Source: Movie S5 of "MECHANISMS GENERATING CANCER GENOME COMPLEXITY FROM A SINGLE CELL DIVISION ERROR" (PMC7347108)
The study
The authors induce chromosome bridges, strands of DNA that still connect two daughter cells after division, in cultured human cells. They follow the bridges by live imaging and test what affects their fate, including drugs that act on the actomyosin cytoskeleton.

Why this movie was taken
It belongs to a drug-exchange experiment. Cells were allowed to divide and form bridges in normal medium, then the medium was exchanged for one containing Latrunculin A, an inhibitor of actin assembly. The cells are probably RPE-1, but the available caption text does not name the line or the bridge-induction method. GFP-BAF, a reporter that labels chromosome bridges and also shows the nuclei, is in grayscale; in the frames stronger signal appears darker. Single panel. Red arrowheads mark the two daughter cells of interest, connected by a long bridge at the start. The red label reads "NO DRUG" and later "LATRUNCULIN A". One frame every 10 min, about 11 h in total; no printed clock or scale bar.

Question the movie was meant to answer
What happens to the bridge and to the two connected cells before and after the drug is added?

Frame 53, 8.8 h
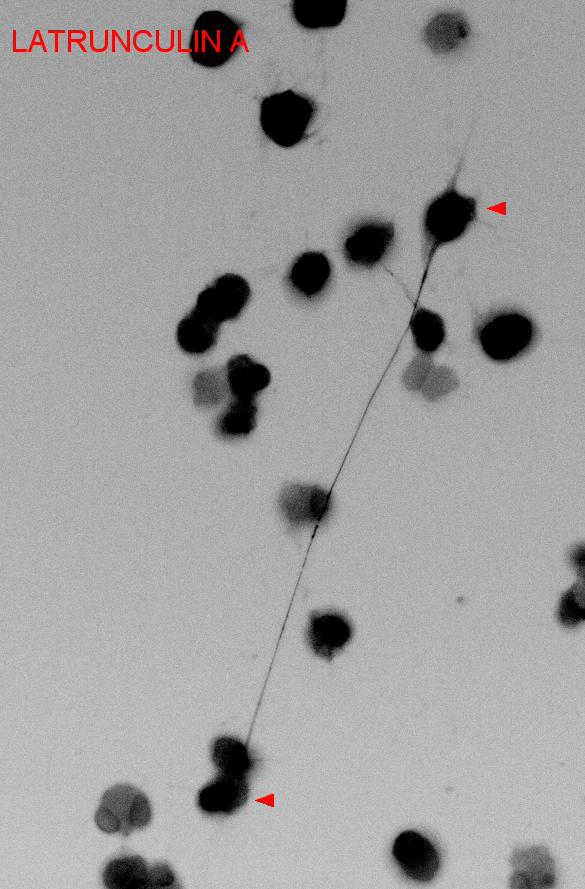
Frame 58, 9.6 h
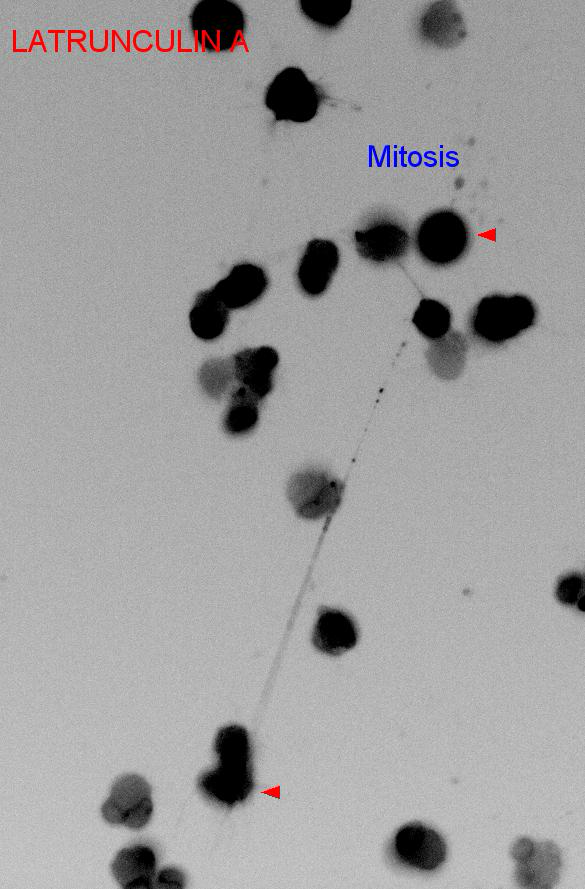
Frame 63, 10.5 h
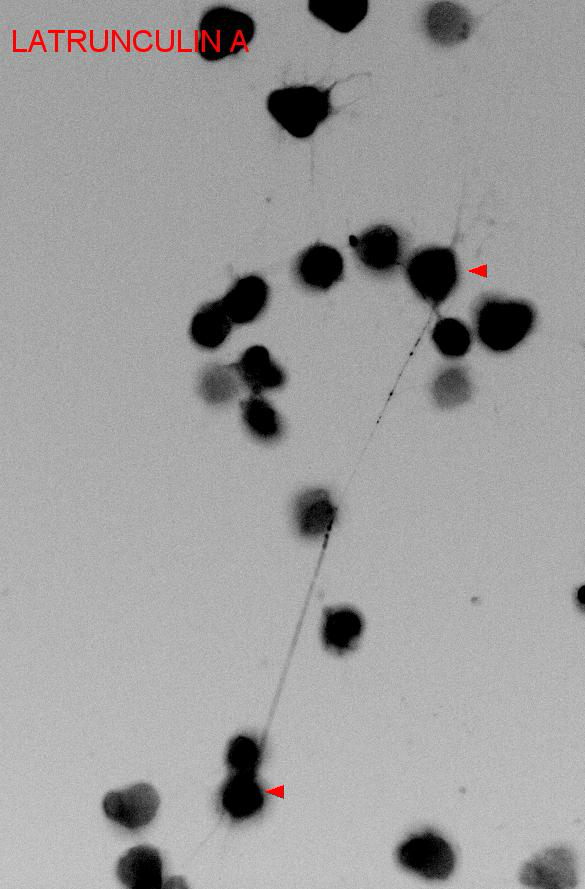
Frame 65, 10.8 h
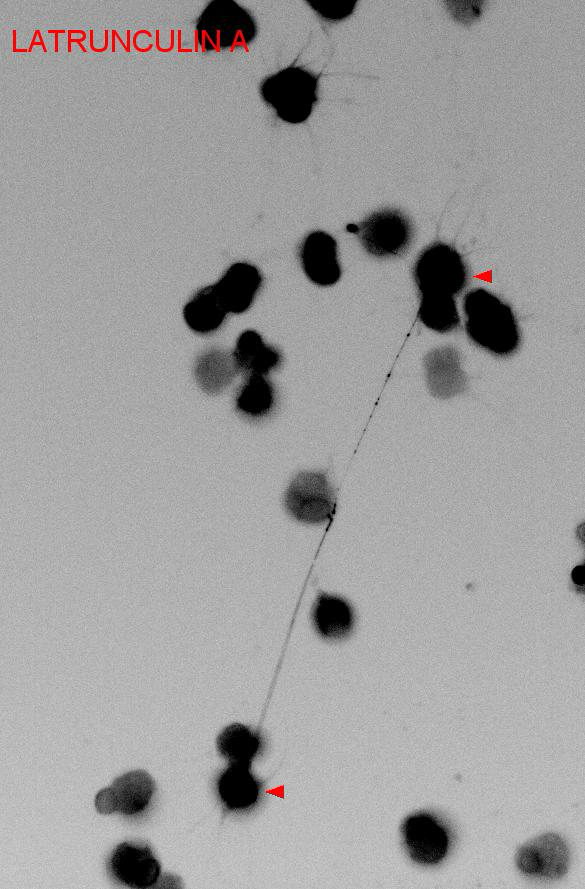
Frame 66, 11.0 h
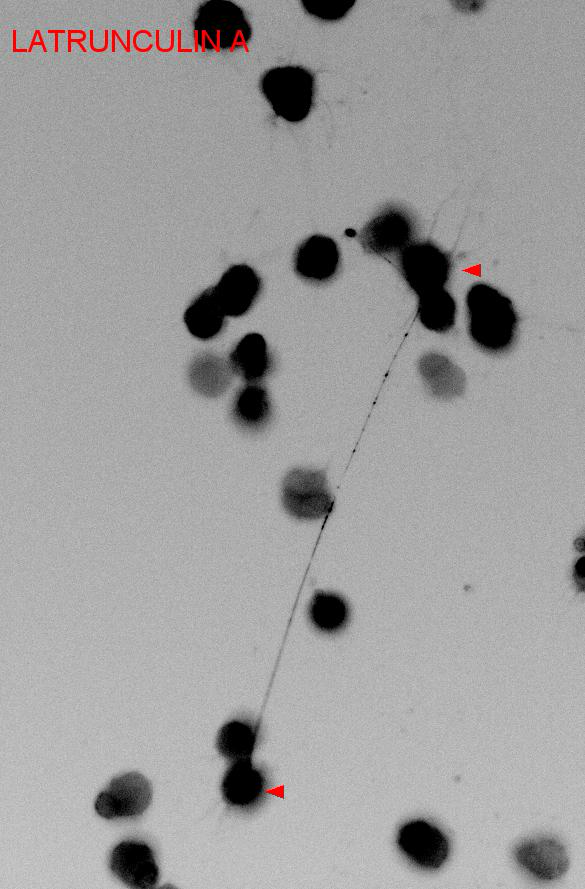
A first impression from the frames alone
Passage through mitosis changes the bridge from a mostly continuous BAF line to a beaded one. Seen: before 9.3 h this half is a mostly continuous line. At 9.6 h isolated BAF beads remain on the old path, and after mitotic exit the returning label is still beaded, with faint stretches between, through 11.0 h. Inference: beads may be chromatin clumps or envelope pockets that shelter BAF, nucleation sites for reassembly, pearling of a membrane tube, or the remains of locally lost DNA. This could mean the bridge is structurally altered by one daughter's mitosis even though it does not visibly snap. Incomplete recovery within one hour is the simpler explanation.

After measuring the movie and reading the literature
DNA bridge looks beaded after one cell's mitosis
In one pair of cells joined by a DNA bridge, the bridge marker on one cell's side fell from an even line to scattered dots during that cell's mitosis, almost vanished, and came back within an hour as bright beads on a fainter line.

What cannot be tested comes first: this is one bridge through one mitosis, with one reporter, under Latrunculin, followed for about 50 min of recovery. No DNA or membrane marker is present, so the cause of the beads is open.

What is seen is clear. For hours the upper half of the bridge is an even line (CV 0.12-0.20, frames 31-56). As the upper cell rounds for mitosis it breaks into dots (CV 0.82-1.50, frames 57-59) and nearly disappears at frame 60 (mean 2.4 against 31.4). From frame 62 it returns as bright beads with a fainter line between, still beaded at the end (CV 0.68). The observation is therefore confirmed, with one correction: a near-blank stage separates the two beaded phases.

The lower half, on the interphase daughter's side, keeps its integrated signal while drifting out of focus, so bleaching and focus do not explain the loss. It is not a perfect control: its CV also rises for a few frames. Loss and recovery reach the zone furthest from the upper cell last, though the upper zones fluctuate as beads move.

The loss is ordinary. The paper attributes it to mitotic VRK activity and shows it on a broken stub (Fig. S13A). It repeats in both other movies in which a bridge enters mitosis (2 of 2): S2, where only the mitotic side of an intact bridge loses BAF, and S7, which also passes through dots.

The beaded return is the less expected part, seen in 1 of 1 bridge that can be followed. The bead pattern persists (r 0.91-0.96). Whether positions carry over through mitosis is undecided, because the test is weak in mitotic frames. In one of three zones the mean is back to its earlier level while the floor between 2-3 beads stays at 50-70%, which favours redistribution. In the other two zones the floor is still rising and overall CV still falls, which favours slow reloading.

I lean slightly towards BAF returning to unevenly packed chromatin or envelope (about 40%), with incomplete recovery close behind (35%) and a pearled membrane tube third (20%; precedents in a check, abstracts only). Local DNA loss is unlikely.

The nearest known result is the source paper's own stub. What remains new is the beaded texture on one intact bridge, which the passages and figures I opened do not describe. The Fig. S14B picture was not opened. Deciding test: DNA dye and membrane marker, followed for hours after mitosis, with and without Latrunculin.

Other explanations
1. Incomplete recovery from a few loading sites, no lasting change (about 35%). For: CV falls from 1.10 to 0.68; gaps fill in 2 of 3 zones; one bead still grows. Against: in 1 of 3 zones the floor is flat for 40 min while the mean is back. Not excluded.
2. Pearled membrane tube or envelope pockets holding GFP-BAF (about 20%). For: actin is disrupted; dots coincide with the rounded, bright mitotic cell and vanish at frame 60. Against: post-exit beads persist and are brightest when soluble BAF should be low. Untested.
3. Local DNA loss or breakage (about 3%). Against: a faint line returns between beads by frames 64-66 and the path stays straight. BAF alone cannot exclude partial loss.
4. Focus or display artefact (about 2%). Against: defocus blurs rather than beads; the lower half keeps its integrated signal. For: that half's CV also rose for a time (frames 60-63).

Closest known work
PMC7347108 (source, opened): nearest. Same mitotic BAF loss and return, on a broken stub; accumulations on bridges noted. Left as new: the beaded texture of the return on one intact bridge.
PMC13258145 (opened, passages only): BAF released at mitotic entry, reloaded through PP2A-Ankle2, binds and stabilises chromatin bridges; passages read do not treat a later mitosis of a bridged cell.
PMC7438335 (abstract only): in flies some centromeric BAF resists mitotic release; a precedent for residual dots, not bridges.
PMC8053085, PMC11835388 (abstracts only): VRK1 and PP2A-Ankle2 control of BAF.
PMC11706780, PMC7018976 (abstracts only): pearls on axons, beads on membrane nanotubes; no chromosome bridges.
PMC9700735 (abstract only): force-dependent nucleosome remodelling; no BAF.

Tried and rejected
- Beads as pre-existing spots, or the same beads surviving mitosis: not shown, not excluded; three of eight during/after pairs and one of four before/during pairs fall below 0.05 uncorrected, and the test has little power in mitotic frames.
- Defocus as cause: it widens the lower half but keeps its integrated signal.
- Bead width as evidence for tubes: beads and line both mostly about 3-4 px equivalent width, uninformative.
- First profile script gave no output; replaced by a check.

